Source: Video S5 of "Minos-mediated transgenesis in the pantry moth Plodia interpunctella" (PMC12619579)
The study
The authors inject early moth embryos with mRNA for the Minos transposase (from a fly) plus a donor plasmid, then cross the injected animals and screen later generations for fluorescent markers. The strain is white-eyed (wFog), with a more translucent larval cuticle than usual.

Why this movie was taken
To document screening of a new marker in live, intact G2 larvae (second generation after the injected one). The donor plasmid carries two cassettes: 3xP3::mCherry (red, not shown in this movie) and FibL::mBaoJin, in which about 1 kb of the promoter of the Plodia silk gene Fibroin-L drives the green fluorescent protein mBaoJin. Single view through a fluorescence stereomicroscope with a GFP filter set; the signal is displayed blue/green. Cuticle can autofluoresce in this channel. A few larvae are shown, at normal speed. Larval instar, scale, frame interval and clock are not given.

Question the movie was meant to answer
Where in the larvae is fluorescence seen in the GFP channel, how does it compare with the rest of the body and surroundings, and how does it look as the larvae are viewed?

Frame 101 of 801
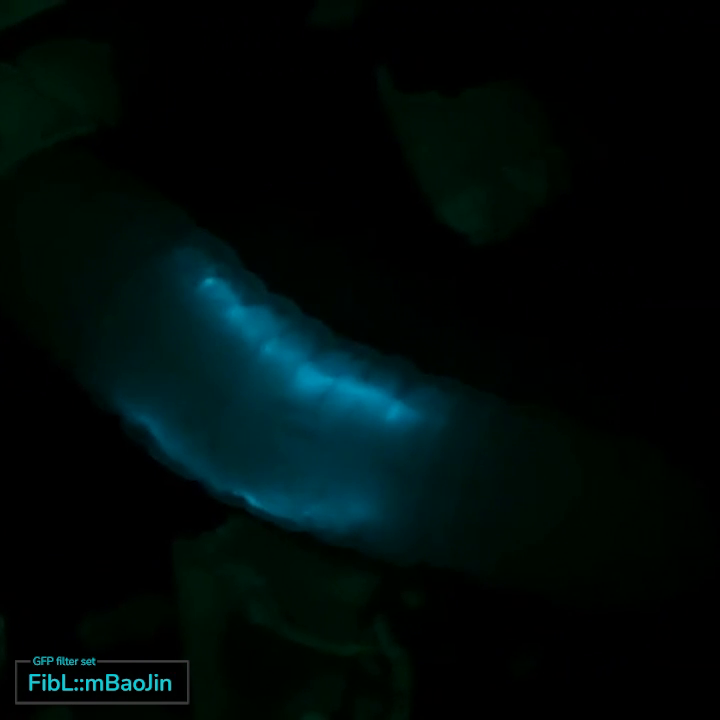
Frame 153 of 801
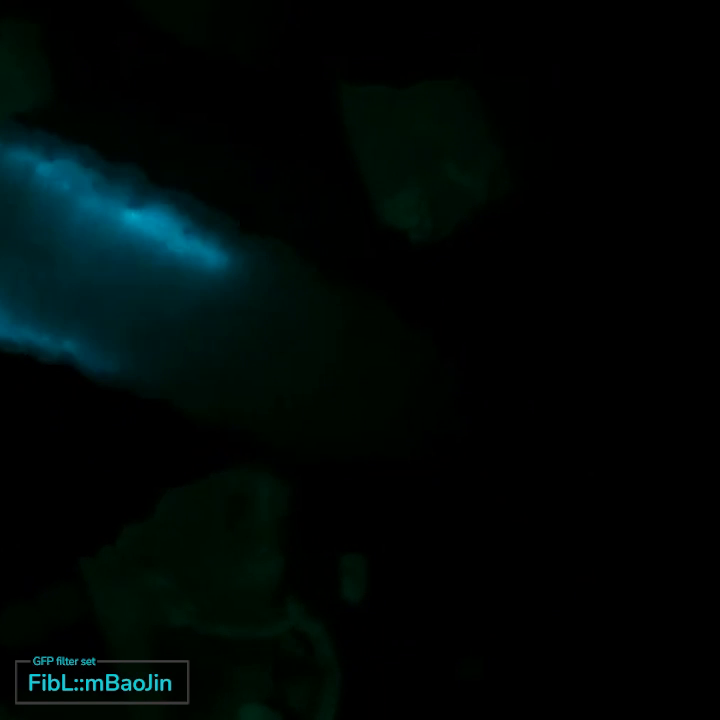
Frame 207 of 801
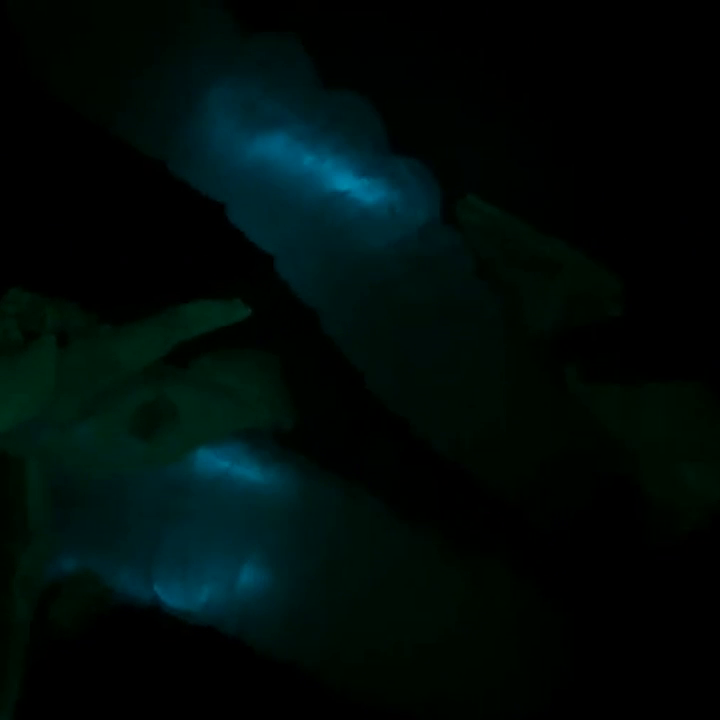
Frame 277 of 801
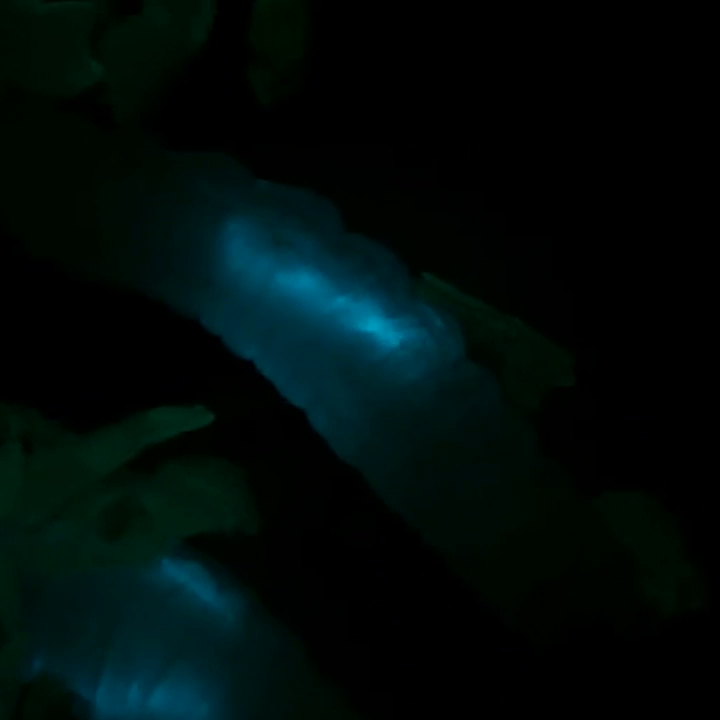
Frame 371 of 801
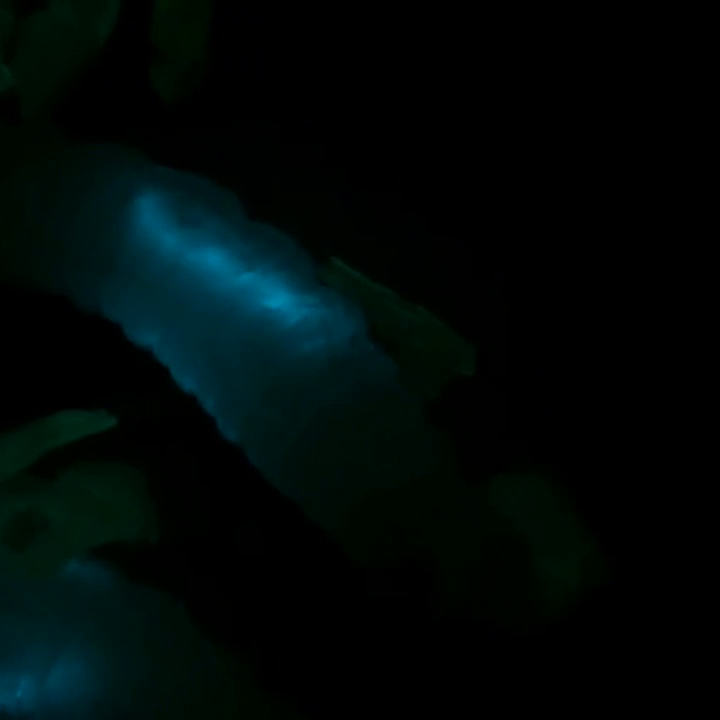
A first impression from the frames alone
Silk glands shuttle, hook and reopen inside the crawling trunk. In the frames, the mBaoJin band ends jump ahead, slip back and fold into a hook while the tail edge moves more evenly. By frame 161 the lower band ends in a hook that was absent at frame 138, and the dark stretch between gland and tail changes length. From other work, the gut slides ahead of the body wall in crawling Manduca caterpillars. The background does not predict the same for silk glands. My inference is that slack glands are pushed by trunk muscle and haemolymph. If so, a gland reporter could report internal organ motion in intact larvae. Body roll is the main competing explanation.

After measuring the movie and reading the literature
Silk glands slip inside a crawling caterpillar
In one crawling pantry moth caterpillar, the glowing silk glands slid forward by about three quarters of a segment relative to the skin before three of five body waves arrived, and by less before the other two.

A caterpillar crawls by a wave of contraction running from tail to head. Do its silk glands, lit here by mBaoJin, ride with the skin or move separately inside it?

The untested part comes first. The main movie has one view and an almost black tail, so sliding cannot be separated from roll or segment stretching in the larva the first reader described. And in the movie where the test is possible, two of five waves did not show a large slip.

The description itself holds in the first larva. The lower gland band ends straight at frames 139-145, hooked at 147-149, straight at 153-157, hooked at 159-165, and straight again by 171-173. The dark gap behind the upper band lengthens and shortens, though its largest value depends on threshold. Folds persist while this larva moves little, and I saw no hook in the second larva.

Video S2 shows one whole larva with segment notches on both flanks. I straightened the body and compared the gland's light front with the next notch ahead. Before three of five waves arrived, the front gained 69-84 px on that notch, 0.7-0.8 of a segment. Before the other two it gained 28 and 5 px. Drift during a quiet stretch was about 20 px, so only the three large slips stand clear of background. In one of these the notch stayed still throughout, and in another a discrete gland tip made the same move. When the body shortened without a passing wave, gland and notches moved together, with no forward slip.

The best reading is that the glands lie loose and can be displaced forward before the wall moves. In the fifth wave the gland was already forward beforehand, so the slip may accumulate rather than be locked to each stride. What pushes the gland was not tested; buckling of a slack tube is a plausible but unproven cause of the hook. Parallax could contribute, but both flanks agree and the shift is large.

The source paper, in the passages, figures and table read, uses these movies only to show bright screening. The nearest paper opened describes the looped Plodia gland in static micro-CT. Gut sliding in Manduca is known from memory and could not be opened. What remains new is gland motion against skin marks in one living larva: a modest finding that needs more animals and two camera angles.

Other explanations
1) Body roll, tilt or foreshortening with glands fixed to the wall. For: single view, lateral bends, one-sided hook, variable slip. Against: both flanks' notches agree while the front passes them by 69-84 px in 3 of 5 waves. Full explanation of S2: 0.12; substantial part of the main-movie hook: 0.5.
2) Wall contraction and extension only. For: gap follows body shape; no slip when the whole body shortened without a wave; wave F shows none in its window. Against: front crosses notches in waves A and C and closes the distance in B. Full explanation of the main movie alone: 0.35; of S2: 0.08.
3) Optical shift of the glow edge (thickness, scattering, focus). For: edge is diffuse, fold shadows appear at S2 f60-64. Against: agreement at 30/50/70% levels in wave C, and a discrete tip in wave A. 0.12.
4) Stage motion, dropped frames or compression. Against: debris and body references, no splice in the main window. Under 0.05.

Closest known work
Nearest opened: PMC12661448 (by keyword), Plodia silk glands, micro-CT showing looping and crossing of the glands along the body. Same organ and species; static anatomy only. Left as new: the gland moving relative to segment marks in a living, crawling larva.
PMC9199175 (by keyword): Drosophila larval crawling as a piston phase plus a wave. Same kind of gait; passages found do not follow internal organs.
PMC12015574 (by keyword): caterpillar crawling mechanics; nothing found on organ motion.
Nearest idea, from memory and not opened: gut sliding ahead of the body wall in crawling Manduca (Simon and colleagues, 2010). A direct search did not return it. It differs in organ and species. Eight searches found no silk gland case; they cover open-access titles and abstracts only.

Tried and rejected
Went against the reading: wave D slip only 28 px, wave F 5 px, no slip in the f214-230 shortening; f161 gap peak vanishes with a relative threshold; folds persist in a slow larva; no hook seen in the second larva. Narrowed: 'in each stride' became 3 of 5 waves. Rejected methods: automatic body axis in the main movie (fails when the band is cut by the frame); green tail contour (too blocky); f163 tail value; notch tracking through S2 wave crests (blur, merging notches); hairs as skin marks (at least one seemed fixed to the ground). S4 viewed more closely but not measurable because skin marks are too dim.

